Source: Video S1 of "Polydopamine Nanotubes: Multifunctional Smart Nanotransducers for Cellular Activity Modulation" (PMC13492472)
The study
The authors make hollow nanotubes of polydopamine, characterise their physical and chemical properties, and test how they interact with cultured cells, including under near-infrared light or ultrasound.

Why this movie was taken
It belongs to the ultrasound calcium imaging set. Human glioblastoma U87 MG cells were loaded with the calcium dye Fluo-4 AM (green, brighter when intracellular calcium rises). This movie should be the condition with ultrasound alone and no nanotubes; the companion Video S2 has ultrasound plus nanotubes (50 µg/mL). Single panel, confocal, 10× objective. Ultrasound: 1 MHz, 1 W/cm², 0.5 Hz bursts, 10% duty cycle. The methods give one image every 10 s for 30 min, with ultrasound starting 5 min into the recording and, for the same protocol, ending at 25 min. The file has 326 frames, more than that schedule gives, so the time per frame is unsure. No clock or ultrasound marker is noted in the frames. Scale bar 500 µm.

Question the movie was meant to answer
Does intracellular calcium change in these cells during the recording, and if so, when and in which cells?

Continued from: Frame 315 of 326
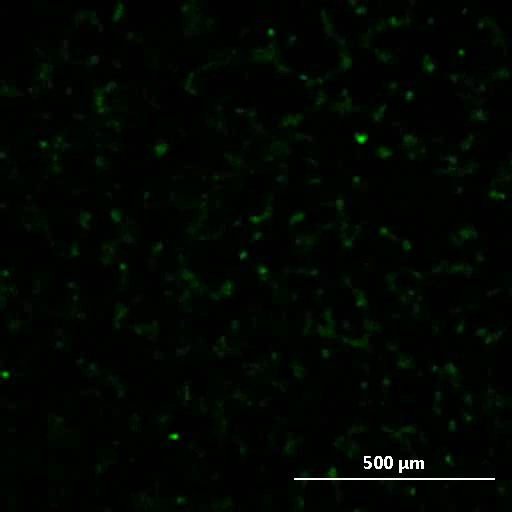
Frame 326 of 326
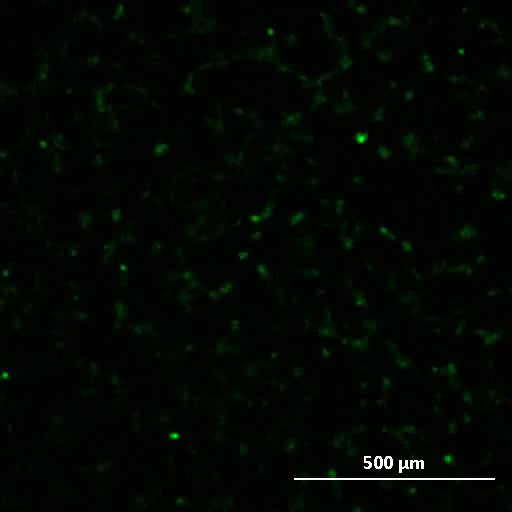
A small cell low in the field, toward the right, raises its cytosolic calcium further as the recording ends. Its Fluo-4 signal, already somewhat above its earlier faint level at frame 315, is nearly doubled by 325 to 326, while its neighbours stay faint. Influx or store release could do this, but rounding or a focus shift remains possible and its recovery is not recorded. The cell beneath the arc's right end and the small upper-right cell that brightened near frame 300 both keep their raised signals, so neither rise has reversed. The arc looks more continuous, but strands elsewhere sharpen too, so this does not show calcium spreading.

If the recording lasts 30 minutes, ultrasound has been off for about five, so the late rise does not need ongoing bursts. Across the movie, calcium changes in scattered single cells: abruptly near frames 48 and 97, more slowly near 122 and 172, and repeatedly in the cell beneath the arc's right end, which first rose before ultrasound by either timing. No wave or population-wide response is visible. Ultrasound alone therefore gives no obvious collective rise here, though weak or rare effects would need cell-by-cell traces and an unstimulated control.

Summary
These U87 MG cells keep cytosolic calcium low as a population, while a few change it independently. In cells generally, pumps and the endoplasmic reticulum hold calcium down, and store release or membrane channels raise it; Fluo-4 reports the balance but cannot name the source.

The first clear rise is slow: the cell beneath the arc's right end nearly doubles its signal between frames 7 and 13, holds it to about 28 and returns by about 39-43. It rises again near frames 72, 133 and 308. Two other cells rise abruptly, within one image: one below the arc at frame 48, recovered by about 57-61, and one low in the field at frame 97, back at its starting level by 108. Slower single-cell transients peak near frames 122, 153 and 172, and others brighten over minutes. Two late rises, near frames 300 and 326, have no recorded recovery. The field's total signal falls by roughly 30%, which bleaching or dye loss would produce. No wave or shared rise appears.

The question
The movie answers this partly. Calcium very probably changes in several single cells, most clearly at frames 7-43, 48-61, 97-108 and 115-137; the slower drifts are less certain because shape, focus or compression could mimic them. Most cells show no clear change, and there is no population-wide rise.

The movie does not establish whether ultrasound triggers any of these. The first rise precedes ultrasound by either timing (frame 13 is at about 1 to 2 min), so some cells are active without it. The frame 48 jump precedes ultrasound if the movie lasts 30 min but follows its start at 10 s per image; the frame 97 jump falls during ultrasound either way. Activity before, during and after the scheduled period fits spontaneous events. In the companion movie, with nanotubes, the same search for abrupt rises finds about 79 among roughly 270 cells, mostly after about frame 60, against 3 among roughly 206 here. The same measure can therefore detect widespread responses, and ultrasound alone did not produce them in this field. One field per condition, without recorded burst times or an unstimulated control, cannot exclude a small effect.

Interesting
1. The cell beneath the arc's right end brightens four times, the first before ultrasound and the last after it should have ended, while its lower neighbour stays nearly level. It may alternate store release with store-operated influx: U87 cells express the reticulum calcium sensor STIM1 (PMC3639102), and store-operated channels are involved in spontaneous slow oscillations in striatal neurons (PMC6927941). Confidence is high for repeated brightening, low for mechanism. A ratiometric dye, calcium-free medium and store-operated channel blockers would test this.

2. The two abrupt transients stay within single cells. Weak gap-junction coupling or little ATP release could confine them; confidence is moderate that no large spread occurred, low about why. Uncaging IP3 in one cell, dye-transfer assays and faster imaging would test this.

3. A small bright cell just above the arc shifts toward it by roughly 15-20 µm between frames 1 and 326, while the arc largely stays put. It may be migrating along or toward the strand, or be loosely attached and pushed by ultrasound or flow. Confidence is high for movement, low for cause. Membrane labelling, tracking and a no-ultrasound control would separate these.

